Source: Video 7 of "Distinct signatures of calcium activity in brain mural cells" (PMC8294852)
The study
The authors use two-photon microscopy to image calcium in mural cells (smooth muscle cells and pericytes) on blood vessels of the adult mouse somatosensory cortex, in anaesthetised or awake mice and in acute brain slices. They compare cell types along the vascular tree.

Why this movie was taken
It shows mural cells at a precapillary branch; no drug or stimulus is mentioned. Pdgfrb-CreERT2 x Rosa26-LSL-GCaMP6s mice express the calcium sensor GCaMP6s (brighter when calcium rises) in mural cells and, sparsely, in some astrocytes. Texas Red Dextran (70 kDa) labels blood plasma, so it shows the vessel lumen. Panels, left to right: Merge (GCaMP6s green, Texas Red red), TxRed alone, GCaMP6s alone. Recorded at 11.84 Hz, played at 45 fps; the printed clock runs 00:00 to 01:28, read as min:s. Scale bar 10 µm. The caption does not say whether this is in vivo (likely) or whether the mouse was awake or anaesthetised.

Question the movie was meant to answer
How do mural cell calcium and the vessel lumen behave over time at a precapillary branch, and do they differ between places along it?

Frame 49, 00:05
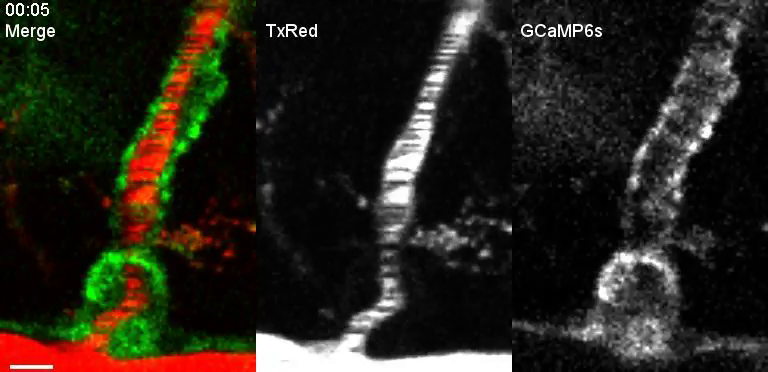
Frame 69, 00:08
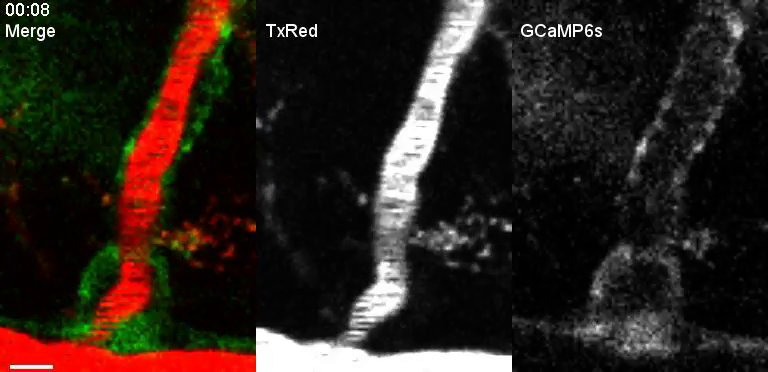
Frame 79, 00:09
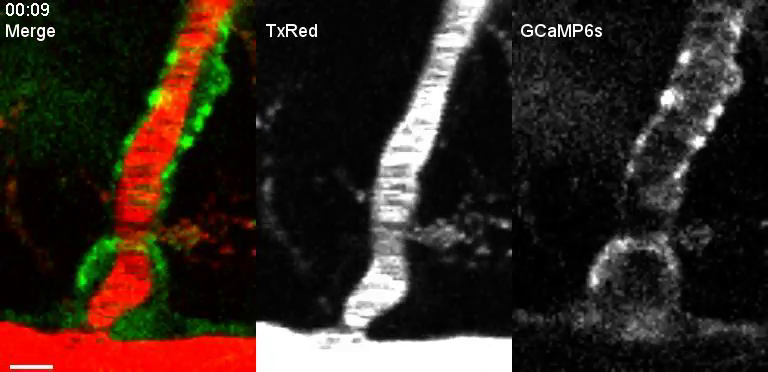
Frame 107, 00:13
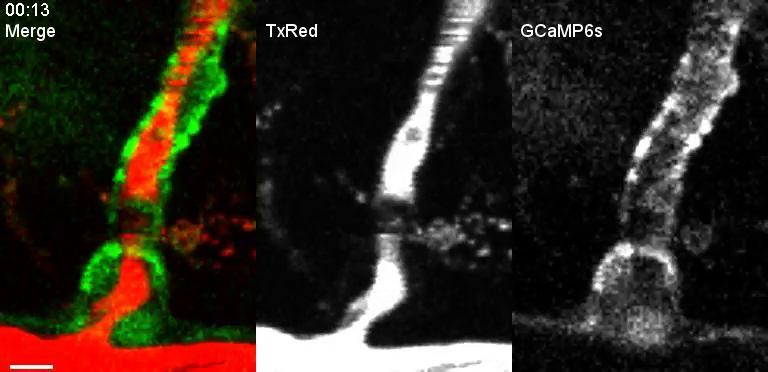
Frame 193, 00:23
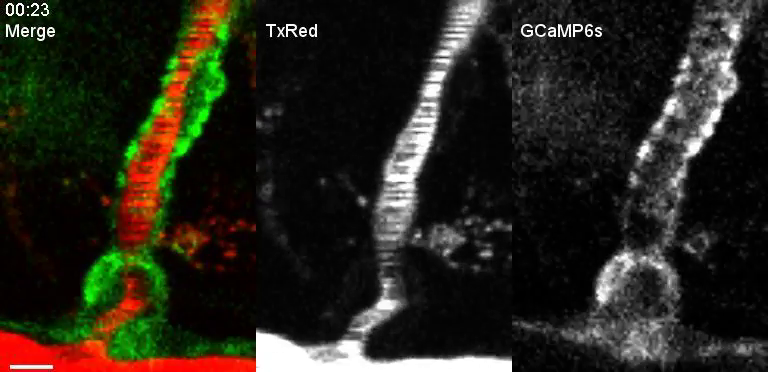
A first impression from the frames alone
Tube calcium is low whenever the arch upstream is held shut, and returns after it opens. Seen: the tube walls are dim in every sustained arch closure or throttle (about 7, 24 to 25, 51 to 56, 70 and 77 to 78 s). They brighten within about one to two seconds of reopening (about 9, 58 to 59, 71 to 72 and 79 s), at 9 and 59 s before or more strongly than the arch. The tube also stays slim while its own calcium is low. Inference: the arch may gate pressure into the tube. Closing it would unload the downstream wall, so myogenic calcium falls and the lumen shrinks passively, and opening it would reload the wall and trigger calcium. That would make the tube a pressure follower during deep closures and would explain why calcium and diameter part there. A shared calcium oscillator with a phase offset could look the same.

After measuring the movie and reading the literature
Vessel-wall calcium drops when the upstream gate shuts
In one movie of one small mouse brain vessel, calcium in the wall cells beyond a branch-point gate fell during all five closures lasting over two seconds, while that stretch stayed narrow, and rose again within about two seconds of each reopening, which fits cells responding to the pressure the gate lets through, although pressure was not measured.

What cannot be tested here comes first. No pressure was measured, no inlet was occluded experimentally, and there is one vessel over 88 seconds. The timing is shown; the mechanism is inferred.

Ensheathing mural cells normally follow a simple rule: more calcium, narrower vessel. The paper reports it and Video 2 shows it (r down to -0.93). In Video 7 the tube beyond the arch departs from it.

The arch closes six times. Two seconds after closure tube calcium has fallen in five of five closures lasting over two seconds, but not in the 0.8-second one. Half-recovery follows reopening in six of six, by 0.5 to 1.7 seconds. At closing the order is arch lumen, tube calcium, arch calcium in six of six. The drop deepens with arch narrowing over nine cycles (rho -0.92). At equally low calcium the tube is about 31 pixels wide with the arch closed and 45 open, in four episodes each, and it widens on reopening in six of six. Focus, saturation and background do not explain this. The tube does not reliably recover before the arch (three of six).

The best reading is myogenic: a closing inlet unloads the wall, and reopening reloads it. Tube width predicts the next calcium change with the sign stretch would give (R2 0.27 to 0.69). Arch lumen predicts tube calcium, whereas tube calcium does not predict arch lumen.

Several measurements cut against it. All three cycles that never close still dip 22-26%, and tube width predicts calcium well away from closures too, while arch lumen then does so weakly; closure deepens a relation rather than creating it. Inside two of five longer closures width and calcium run opposite ways, and in the longest, calcium partly recovers before opening. Low-calcium duration does not track closure duration by rank (p=0.17). Arch calcium falls too, the parent arteriole narrows with the arch, and the opening frames show low tube calcium with the arch open. A variable-period shared oscillator, or lost flow rather than lost pressure, remains possible. "Inlet" is safer than "arch".

In the passages and figures opened, the paper only uses this movie to illustrate where flow is regulated. The nearest paper opened, on precapillary sphincters, already has the gate, the pressure drop and occasional occlusion. What is left is downstream wall-cell calcium through spontaneous closures, in one vessel: a new case of a known kind. The deciding test is a brief local inlet closure or dilation with tube calcium imaged, with and without calcium-channel block, separating pressure loss from flow loss.

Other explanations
1. Shared oscillator with phase offset and variable period, about 28%. For: tube and arch calcium correlate at zero lag (0.69); arch calcium falls in closures too; non-closing cycles dip (3/3); a width-calcium relation persists away from closures; duration match not significant by rank. Against: parent wall signal is higher during closures while the tube falls; tube calcium does not predict arch lumen; width jumps at opening 6/6.

2. Flow or metabolic signal (lost shear, hypoxia, potassium) relaxes the tube, about 12%. For: plasma stalls or slows in deep closures. Against: a trickle continues at 51-57 s yet calcium stays low, and recovery takes about a second. Stretch and flow cannot be separated here.

3. Ordinary decay after a contraction with lumen lag, about 4%. For: calcium peaks near closure. Against: recovery follows reopening 6/6; equal low calcium goes with two widths by arch state.

4. Focus or motion artefact, about 1%. Background and debris do not explain a 40% fall.

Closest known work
Nearest opened: PMC6971292 (passages). Precapillary sphincters as adjustable pressure-drop sites, with occasional RBC stalling and occlusion of the first-order capillary after spreading depolarisation, and models of pressure lowering downstream. Same: anatomy and gating. Left as new: downstream mural calcium followed through spontaneous closures, in one vessel.

PMC12634987 (passages): blood-pressure surges, sphincters and myogenic responses downstream by diameter. Differs: imposed pressure rise, no calcium in the passages read.

PMC10942987 (passages): SMC calcium oscillations drive arteriolar vasomotion; 2 h occlusion abolishes them. Differs: ischaemic injury, not seconds-long unloading.

PMC9225307 (passages): pressurised arteriole-capillary preparation with mural GCaMP. Differs: ex vivo, no closing inlet.

PMC8339585 (abstract in search only): myogenic tone as pressure-induced smooth muscle activity. A direct pressure-calcium paper on CNS pericytes, recalled, was not found in two searches: a lead only.

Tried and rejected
Complete flow arrest in every closure: texture falls at 5.5-7.7, 68.7-70.9 and 73.9-78.7 s on average (7.8-10.0 against 11.4 open) but not clearly in the other three. Tube leading arch in recovery: 3 of 6, rejected as a rule. Arch as sole gate: parent edge also predicts, neither adds to tube width. Closure duration setting low-phase duration: rank test p=0.17, dropped as strong evidence. Local stretch setting calcium throughout each closure: positive in 3 of 5, negative in 2 of 5. Fixed parent-wall ROI dropped because the wall moves; the edge-following ROI is still crude. Focus and background shifts tested and insufficient.

